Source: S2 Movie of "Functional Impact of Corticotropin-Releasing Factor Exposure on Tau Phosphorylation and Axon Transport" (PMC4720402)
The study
The authors treat cultured hippocampal neurons from E18.5 C57BL/6J mouse embryos with the stress peptide CRF, for 0.5 h ("acute") or 2 h ("chronic"), and examine tau phosphorylation and the axonal transport of two cargoes, BDNF and mitochondria.

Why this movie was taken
It is the CRF-treated example (2 h; 10 µM in the transport experiments), paired with a vehicle control in S1 Movie. Neurons grow in microfluidic chambers that separate axons from cell bodies. BDNF coupled to the quantum dot QD655 (0.2 nM) was added to the distal axons 45 min before live imaging (100x oil, epifluorescence). Bright spots are QD-BDNF signal; the purple-to-orange colours appear to be an intensity scale. Single panel. The first frame carries the word "Retrograde" (towards the cell body), but which side the cell body lies on is not clear from the frames supplied. The printed clock runs 00:00 to 01:59, probably min:s; the methods give 2 frames/s for acquisition. Scale bar 10 µm.

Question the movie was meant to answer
How do QD-BDNF spots move along axons after CRF treatment, in which direction, how fast and how far?

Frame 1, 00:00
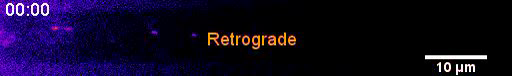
The axon is carrying a growth-factor message home. BDNF added at the distal axon binds receptors such as TrkB and is taken up into endosomes. In other neurons, dynein with dynactin hauls these signalling endosomes along microtubules toward the cell body, often at around 1 µm/s with pauses, to support survival and gene expression. Tau binds the same microtubules, and phosphorylation weakens its grip, which could alter the track or its motors. The experiment asks whether two hours of CRF, acting through its receptors, disturbs this traffic.

Only the QD-BDNF is labelled, so the axon must be inferred from its cargo. Four puncta lie along a nearly straight line, as expected for endosomes in one axon or a few bundled in a microgroove: two about 2 µm apart, a third roughly 14 µm beyond, and a fourth some 6 µm further. Uptake was therefore probably under way before imaging, although one frame cannot separate internalised cargo from BDNF still on the surface. Each punctum could hold one or several dots. The diffuse patch near the paired puncta lacks a sharp edge and may be out-of-focus label or autofluorescence, so I would not count it as cargo. Direction, speed and any CRF effect remain open.

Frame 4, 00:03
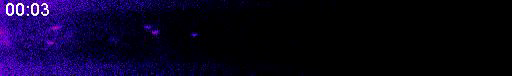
The labelled BDNF cargo is standing still for these three seconds. At about 1 µm/s an endosome would have covered roughly 3 µm, yet the two puncta farthest along the axon hold position, and none of the others can be followed moving.

What changes is which dots are emitting. In the original pair, one punctum fades and returns at essentially the same place, while its partner has now gone dark. A punctum about 1.5 µm from the third one has come up where faint signal was already present, and another has appeared and stayed put about 2.5 µm from the pair. This fits quantum-dot blinking, implying one or very few dots per punctum, better than arrival or departure of cargo, although brief focus shifts could contribute.

The stationary cargo could be endosomes pausing between dynein-driven runs, tethered endosomes, or BDNF still on the surface. Three seconds cannot attribute this to CRF. My earlier count of four on one line was too low: cargo lies off that line, perhaps in neighbouring axons, and the diffuse patch may contain dots too.

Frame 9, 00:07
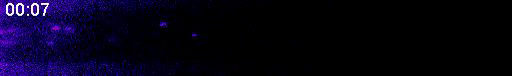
Most of the labelled BDNF cargo remains parked, but one endosome may have started a run. The farthest of the original puncta and the brighter member of the original pair still hold position, now for about seven seconds. The pair's dark partner has come back at its old site, which strengthens the blinking reading over departure.

The middle cluster behaves differently. Its two puncta flickered, then nearly vanished, and at 00:07 a single punctum sits about 2 µm ahead, toward the farthest punctum. If this is the upper one having moved between 00:05 and 00:07, it ran at roughly 1 µm/s, within the range of dynein-driven transport known from other neurons. Its track is almost lost at 00:06, however, so another dot switching on there is equally plausible. Continued displacement the same way would decide it.

A very faint punctum also appeared briefly far along the axon's line without clear travel. Whether any motion is retrograde, or altered by CRF, remains open.

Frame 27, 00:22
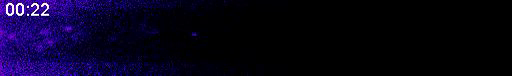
One BDNF cargo beside the third original punctum is probably mobile, but it has turned back instead of continuing its run. It lies about 1.5 µm ahead of the third at 00:08, then falls back more than 2 µm by 00:10 and over 4 µm in all by 00:14, with a short forward step at 00:12. From 00:16 to 00:20 it stays roughly 2 µm behind the third, bright at 00:16 and again at 00:20. Only one such punctum emits at a time, at a succession of places along one path, which separate dots blinking independently would rarely produce. Reversals like this could come from opposing dynein and kinesin, or from a cargo diffusing along a short stretch of axon.

The rest stays parked. The farthest original punctum has held its place for about 22 seconds, too long for a brief gap between steps, so it could be a tethered endosome or BDNF still on the surface. The third punctum goes dark and relights at its site, and one member of the pair also goes dark, as blinking dots would. A punctum now persists within the diffuse patch, so that region probably does contain cargo. No sustained transport is established, and slowing by CRF cannot be inferred without the control.

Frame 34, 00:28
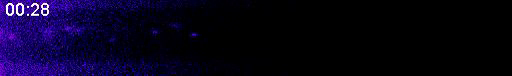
The mobile BDNF cargo makes a forward run past the third original punctum, then starts to turn back. It is faint and level with that punctum at 00:23, brightens 1 µm ahead of it at 00:24, lies about 2.5 µm farther on at 00:25 and creeps another 0.6 µm by 00:26. That is over 4 µm in three seconds, within the range of motor-driven endosomes in other neurons. By 00:27 it has slipped back about 1.5 µm, and it hardly moves by 00:28. The third and farthest puncta do not shift, so stage drift cannot explain this. Because the intermediate positions follow in order, one moving cargo is likelier than separate blinking dots. Opposing motors, or fast diffusion within a confined stretch, could both produce the reversal.

Two other cargoes remain anchored. The farthest original punctum goes dark for a second at 00:24 and relights in place, still at its site after 28 seconds; the third has relit and held its site from 00:23. Such persistence favours tethered endosomes, or BDNF still on the surface, over brief pauses between dynein steps.

In the original pair, the brighter member nearly disappears at 00:27 and faintly returns in place, again like blinking. Sustained retrograde transport is still not shown.

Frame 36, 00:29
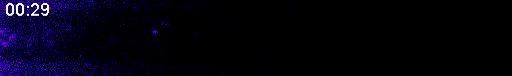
The labelled BDNF cargo that was shuttling between the two anchored endosomes probably slips backward again, giving up more of its forward run. Its faint punctum now lies almost 2 µm closer to the third original punctum, while that neighbour holds its site and brightens, so drift of the axon or stage cannot explain the shift. Such a step in about a second fits a short motor-driven run, or a motor letting go and the cargo recoiling or diffusing. A second dot blinking on remains possible because the link rests on one jump. Reversal so soon after a run still suggests opposing motors or confinement rather than committed retrograde transport.

The farthest original punctum almost vanishes, with no sign of it travelling away. The pair fades too, and the background falls abruptly across the field, so blinking plus a brief focus or illumination change is likelier than release of several tethered cargoes at once. At the near end of the axon field, a few separate puncta emerge, either newly emitting or newly arrived.

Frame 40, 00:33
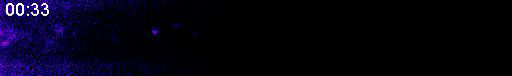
The shuttling BDNF cargo probably reverses again, regaining the ground it lost at 00:29. Its punctum, barely detectable at 00:30, creeps toward the farthest endosome, advances about 1 µm between 00:31 and 00:32, then almost stops: just over 2 µm in four seconds, ending near its 00:28 position. The third original punctum flickers strongly without leaving its site, so the axon itself has not shifted. Returning over the same short stretch favours opposing motors or a confined, loosely tethered endosome over committed retrograde transport. Intermediate positions make separate blinking dots less likely, though the faint signal at 00:30 leaves a gap.

The farthest original punctum reappears faintly at its old site by 00:32, and the pair relights too, supporting my view that neither had been released. A very faint punctum about 31 µm beyond the farthest one shows at 00:32, at the same site where one flickered around 00:05 and from 00:10 to 00:13. It is therefore probably a fixed cargo blinking on, not one passing through. The effect of CRF remains unresolved.

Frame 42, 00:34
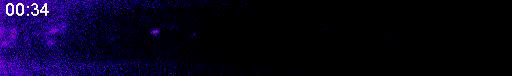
The BDNF cargo that was shuttling between the two anchored endosomes drops almost out of detection, so its latest forward creep cannot be followed further. Only a trace remains near its 00:33 site, which suits a dot going dark better than a run away. The third and farthest original puncta still hold their sites, supporting tethering or surface retention.

In the original pair, the rear member relights at the site it held at 00:00, while a weaker spot lies between the two old sites, near where signal sat a second earlier. One endosome may have slipped back by about 1 µm, or a third, closely spaced cargo may lie between the pair. I favour the second, because the rear position matches its old site and the background rises across the field at the same moment, as a focus or illumination change would cause.

A barely detectable trace lies about 21 µm beyond the farthest punctum, some 10 µm short of the remote site lit at 00:32. It is too faint and brief to read as a cargo moving between the two. Sustained retrograde transport is still not shown.

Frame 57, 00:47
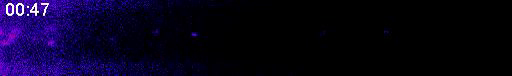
The mobile BDNF cargo probably makes another round trip while most cargo stays parked. It is faint but traceable, falling back between 2 and 3 µm to lie level with the third original punctum by 00:38. It then brightens about 1 µm ahead of it at 00:39 and leaves traces nearly 2 µm farther on by 00:41 to 00:45. It returns to the stretch it occupied at 00:33 without leaving it, as a confined cargo or one pulled by opposing motors would.

The original pair relights at its old sites. Its two members sit just over 2 µm apart and emit together from 00:37 to 00:43; the rear one then fades first, and the front one is dark by 00:47. Their positions match 00:00, so these are two fixed cargoes rather than one slipping backward. The lower punctum near them disappears and relights in place, so it was blinking rather than leaving.

The same retention extends along the axon. The punctum about 31 µm beyond the farthest original one returns repeatedly at its site, and another flickers in place about 10 µm nearer. Both could be tethered endosomes or BDNF held at the surface. No sustained retrograde run appears, and immobility alone cannot be blamed on CRF.

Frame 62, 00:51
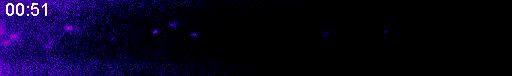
The labelled BDNF cargo is still being held along the axon, and none of it makes a run in these four seconds. The two members of the original pair emit together again at 00:49, just over 2 µm apart at their old sites. The rear one then goes dark while the front one stays put and brightens to 00:51. Seen only before and after, this could be mistaken for a forward step, but both sites have emitted together since the start, so two fixed blinking cargoes remain the better reading.

The off-line cargo that shuttles between the third and farthest original puncta reappears at 00:50. It lies within its former territory and hardly moves by 00:51. It has gained little net distance since 00:33, favouring confinement or loose tethering over a committed dynein run. Those two neighbours hold their sites while their brightness varies, and the remote pair flickers in place. Paused, tethered and surface-bound BDNF still cannot be separated here, nor can any CRF effect.

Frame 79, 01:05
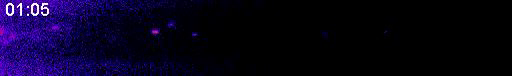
The BDNF cargo lying off the line between the third and farthest original puncta is truly mobile, yet it goes nowhere, because it turns round almost every second. It drops back nearly 2 µm at 00:52, regains it at 00:53, slips back to about 1.3 µm behind its 00:51 position at 00:56, and jumps forward about 2.5 µm by 00:58. It retreats almost 1 µm by 01:00 and pauses to 01:02, then seems to fall over 3 µm, leaving only a trace beside the third punctum at 01:03. By 01:05 it is back near its 00:51 position. Both neighbours hold their sites, ruling out drift.

Such rapid turns within a few micrometres resemble the back-and-forth motion described for QD-BDNF in untreated sensory axons, a diffusive-like movement confined to 3–7 µm (PMC9008462). Single steps of 1–2 µm per second are fast for passive endosome diffusion, so opposing dynein and kinesin remain possible, as does a swaying neurite.

The two members of the original pair alternate in brightness about 2 µm apart without shifting, as blinking neighbours would; the lower punctum near them stays undetected. The third punctum brightens in place, and the remote pair flickers at its sites. Reversal without net delivery is clear here, but attributing it to CRF needs the control.

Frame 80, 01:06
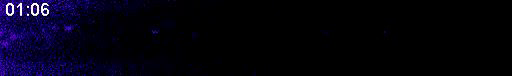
The labelled BDNF cargo stays held along the axon, and no run can be seen in this second. Nearly every signal falls together, including the haze around the cargo near the original pair, so a brief focus or illumination change is likelier than several endosomes leaving or losing label at once. The third and farthest original puncta and the remote pair all leave dim traces at their old sites, as anchored cargo would.

One cargo goes against this trend. In the original pair, the front member brightens while the rear one fades. Taken alone, this could pass for a 2 µm forward step, but both sites have emitted together before, so two blinking endosomes remain the better reading.

The mobile cargo off the line drops out of detection. Whether it moved, went dark or was simply dimmed with the rest cannot be told, so its back-and-forth track is interrupted here.

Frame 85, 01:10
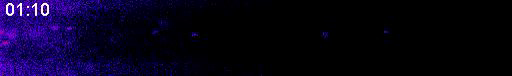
The mobile BDNF cargo is still confined beside the third original punctum and has lost ground. It reappears at 01:07, so its loss at 01:06 was dimming or blinking rather than departure, but it now lies almost 2 µm behind its 01:05 position. It then advances about 0.8 µm by 01:08, is almost undetected at 01:09, and returns faintly near its 01:07 position at 01:10. One short step like this could be motor-driven or simple jiggling on a loose tether.

The remaining cargo stays held. Both members of the original pair emit together throughout 01:07 to 01:10, which shows that nothing had stepped forward from one site to the other at 01:06. At 01:08 the third punctum is bright while the farthest is dark, and both are lit in place at 01:10. Such independent flicker points to blinking, since focus alone would dim them together. A faint punctum between 6 and 7 µm behind the third at 01:09 is another fixed cargo, because it has flickered at that site since the first seconds. Sustained retrograde transport remains unseen.

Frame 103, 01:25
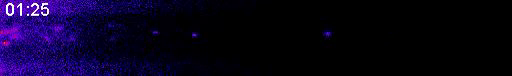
The mobile BDNF cargo makes its longest backward excursion yet, passing the third original punctum and probably travelling well beyond it. It shifts about 3 µm toward the original pair between 01:10 and 01:13, recovers roughly 1 µm by 01:18, and hovers just behind the third until 01:20, when it is bright and distinct. By 01:22 it is bright again over 1 µm farther back. At 01:23 and 01:24 only traces near the noise remain, but its old site is empty, and a faint punctum at 01:25 lies 4–5 µm behind the 01:22 position. If this is the same endosome, it covered about 6 µm in five seconds, just over 1 µm/s, as a motor-driven run would. A gap of two seconds leaves that link probable rather than proven.

The other cargo stays held. The third and farthest puncta vanish at 01:15 and relight in place, the third brightest at 01:22 and 01:23, and both members of the original pair shine together at their old sites. A further punctum lights up about 1.5 µm below the pair's front member from about 01:15 and then stays put, so it switched on rather than arrived. The outermost remote cargo fades without visible travel. Whether the excursion is retrograde remains unknown.

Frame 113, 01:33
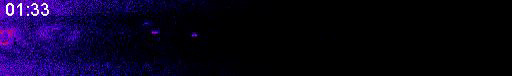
A BDNF cargo now makes a sustained forward run. The punctum seen faintly behind the third original one at 01:25 brightens there at 01:27, then advances over 5 µm by 01:33, ending beside the third punctum. It stalls or slips back slightly between 01:29 and 01:31, but averages about 0.9 µm/s. The third holds its site, so drift cannot explain this. Ordered steps at this speed favour a motor-driven endosome with a brief pause. Its last position, a little to the side of the run's early part, matches a place the mobile cargo occupied at 01:17, so the cargo appears to follow a bent path it has used before. The return also makes it likelier that the mobile cargo had travelled back this far, though whether this leg is retrograde remains unknown.

A fixed cargo flickers below its starting point, matching the site at 01:09. A second cargo may be moving ahead of the pair: a punctum advances nearly 2 µm between 01:30 and 01:31, reaching about 4 µm ahead of the front member, and slips back almost 1 µm by 01:32. The pair relights in place, while the nearer remote cargo fades out without travelling.

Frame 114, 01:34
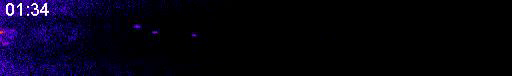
The mobile BDNF cargo probably gives back part of its run as soon as it reaches the third original punctum. A brighter punctum now lies roughly 1.5 µm behind the faint one seen at 01:33, while the third and farthest puncta hold their sites, so the axon has not drifted. A backward step of that size in a second would suit a brief motor reversal, or detachment followed by recoil. It would also repeat the earlier stop-and-return behaviour rather than committed transport.

The jump rests on one frame, however, and the cargo brightens as it shifts. The faint 01:33 dot may have been a separate cargo, in which case the runner stopped short of the third punctum and my 5 µm estimate was too long.

The haze around the original pair dims while the fixed puncta stay visible, so it is probably out-of-focus or background signal rather than cargo leaving. The pair region still emits, with its brightness redistributed, as blinking would do.

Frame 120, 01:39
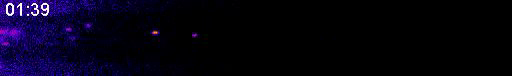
The mobile BDNF cargo keeps reversing beside the third original punctum instead of leaving. It edges forward about 0.8 µm by 01:35, slips back as far as a faint trace at 01:36, then advances about 2 µm by 01:37. That brings it alongside the third punctum again, so the faint dot there at 01:33 was plausibly the same cargo. Opposing motors on a loosely held endosome, or back-and-forth diffusion in a confined stretch, would fit, though dim signal leaves gaps.

A second cargo is probably mobile too. At 01:38 a punctum sits 4–5 µm ahead of the pair's front member and moves back about 1.4 µm by 01:39, repeating the slip seen near there at 01:31–01:32. It is not the first cargo, whose position at 01:37 lies over 8 µm ahead and which leaves a trace there at 01:38.

The third and farthest puncta stay anchored. The two members of the original pair relight in place, and the newer punctum just below the front one also emits; the rear one is dark again by 01:39. Committed transport is still not seen.

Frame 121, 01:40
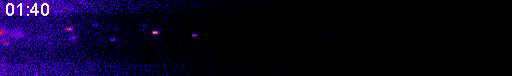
The second mobile BDNF cargo probably reverses just as the first one has been doing. Its punctum, ahead of the original pair, dims and now lies about 1 µm farther forward, close to where it was at 01:38 before it slipped back. The third and farthest puncta hold their sites, so the axon has not drifted. Cancelling a step within two seconds fits opposing motors or a loose tether, although the signal is weak enough for a second dot to explain it.

A trace about 2 µm behind the third punctum, off its line, may be the first mobile cargo relit within its usual range. Another faint punctum, 6–7 µm behind the third, matches the fixed cargo seen there at 01:09, so I read it as blinking on rather than arriving.

The pair's front member holds its brightness and the punctum just below it brightens in place, while the background rises across the field. That suggests a focus or illumination change rather than new cargo. No committed run is seen.

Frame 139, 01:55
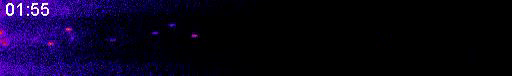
The mobile BDNF cargo keeps shuttling past the third original punctum, but this time it ends well ahead. From 01:44 it jumps about 4 µm forward to 01:46, passing the third, then falls back over 2.5 µm by 01:48. It hovers within about 1.5 µm of the third until 01:54, then steps about 2 µm forward by 01:55, while the third and farthest puncta hold their sites. Fast steps broken by reversal and a pause of several seconds could be short motor-driven runs with opposing motors engaged, or a confined cargo diffusing back and forth. It has regained the territory it shuttled in before 01:10, so even a net gain of about 4 µm since 01:44 is not committed transport.

The cargo 6–7 µm behind the third stays put throughout, confirming it is fixed. The punctum behind and below the pair relights by 01:48 at the site where it first appeared at 00:01. It had been dark for nearly a minute, so it blinked on rather than arrived. The pair's rear member and the outermost remote cargo blink in place. The second mobile cargo is lost without a track.

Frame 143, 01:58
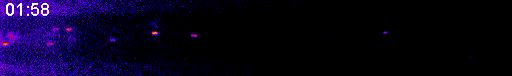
The mobile BDNF cargo turns back again and gives up nearly all of its latest advance. It retreats almost 3 µm in three seconds, quickest at first (roughly 1.4 µm by 01:56) and slower after, ending level with the third original punctum. Because the third and farthest puncta hold their sites, the axon has not drifted. A stepwise return near 1 µm/s is within motor speed and does not look like a single elastic recoil. Since every gain is soon cancelled, though, opposing dynein and kinesin cannot be told from a cargo diffusing in a confined stretch, and a swaying side neurite is possible.

Elsewhere the cargo stays held. The third punctum brightens in place, the outermost remote cargo relights at its site, and the cargo behind and below the pair goes dark at 01:56 and returns unmoved, confirming it is fixed. At the near end of the field, one punctum may have moved about 1.6 µm forward, or a neighbour switched on.

Over nearly two minutes, no cargo has been followed across the field. Linking that to CRF, or calling any leg retrograde, needs the control and the cell-body side.

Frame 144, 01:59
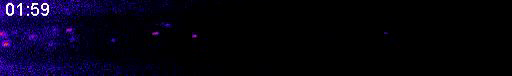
The mobile BDNF cargo reverses once more, so the movie ends with it still shuttling near the third original punctum. After retreating level with that punctum by 01:58, it now lies about 2 µm ahead, while the third and farthest puncta hold their sites, ruling out axon drift. A step this quick suits a motor-driven run, perhaps by one of two opposing motor types, or one more swing of a confined cargo, although it rests on a single jump and a separate dot remains possible.

At the near end of the field, one punctum disappears as two others emit, one nearly 2 µm behind it and one about 3 µm ahead. The forward one lies where a punctum was already lit at 01:56 and 01:57, so it is a neighbour relighting rather than a fast run, and the movement I suggested there at 01:58 is weakened.

The cargo behind and below the pair, the fixed cargo behind the third punctum and the outermost remote one dim in place. The last second shows local reversal but no committed transport, and assigns neither direction nor a CRF effect.

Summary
BDNF taken up at distal axons travels home in signalling endosomes, which in sensory axons average about 1 µm/s with pauses and rarely reverse (PMC9008462). In this CRF-treated field, most labelled cargo stayed put. The third and farthest original puncta blinked but held their sites from 00:00 to 01:59, the original pair kept relighting in place, and a remote punctum about 31 µm beyond the farthest did the same.

One cargo, lying slightly off their line, was mobile almost from the start. Calling movement toward the farthest punctum forward, it fell back over 4 µm between 00:08 and 00:14, ran forward over 4 µm from 00:23 to 00:26, and turned round nearly every second between 00:51 and 01:00. It probably moved back about 6 µm between 01:20 and 01:25, returned over 5 µm between 01:27 and 01:33, then shuttled to the end. Its places cover about 12 µm, yet it finished within 1 µm of where it had been at 00:29. Just one such punctum shows at a time, which independent blinking dots would not do. A second cargo ahead of the original pair may have behaved similarly from about 01:30.

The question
Largely, for this field. Most QD-BDNF spots made no measurable progress; compare the third and farthest puncta at 00:00, 01:05, 01:34 and 01:59. The mobile cargo moved both ways, usually 0.5–1.5 µm in a second and occasionally 2–3 µm by the printed clock, in legs of up to about 6 µm, without net delivery. No cargo was followed across the field. In the paired vehicle movie, by contrast, one cargo runs about 29 µm at 1.2 µm/s, and the clear long runs go toward the side called forward here. Forward is therefore probably retrograde if both movies were oriented alike, though the label does not prove it. The contrast agrees with impaired transport after CRF, but one field each cannot show it. Similar back-and-forth motion over 3–7 µm occurs without CRF in sensory axons, mainly where the QD-BDNF was added (PMC9008462), so position along the axon could also explain it.

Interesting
First, the mobile cargo reverses so often that forward and backward steps tend to cancel. This could be a tug between dynein and kinesin, or confined diffusion before committed transport begins. I am fairly sure of the reversals, but not of the cause. Faster imaging with a non-blinking label, with and without dynein inhibition, would test it.

Second, several cargoes hold their sites for nearly two minutes. They could be tethered endosomes, surface-bound BDNF, or dots stuck to the glass. Retention is well supported; its location is unknown. A membrane-impermeant quencher or acid wash would remove only surface signal, and Rab5 or Rab7 would mark endosomes.

Third, the mobile cargo passes the third punctum about 1.5 µm to one side and follows much the same bent path on each pass. A separate axon or branch running beside the anchored cargo could explain this. I am fairly sure of the path, but only guessing at its cause. Filling single axons with a membrane dye after tracking would show it.

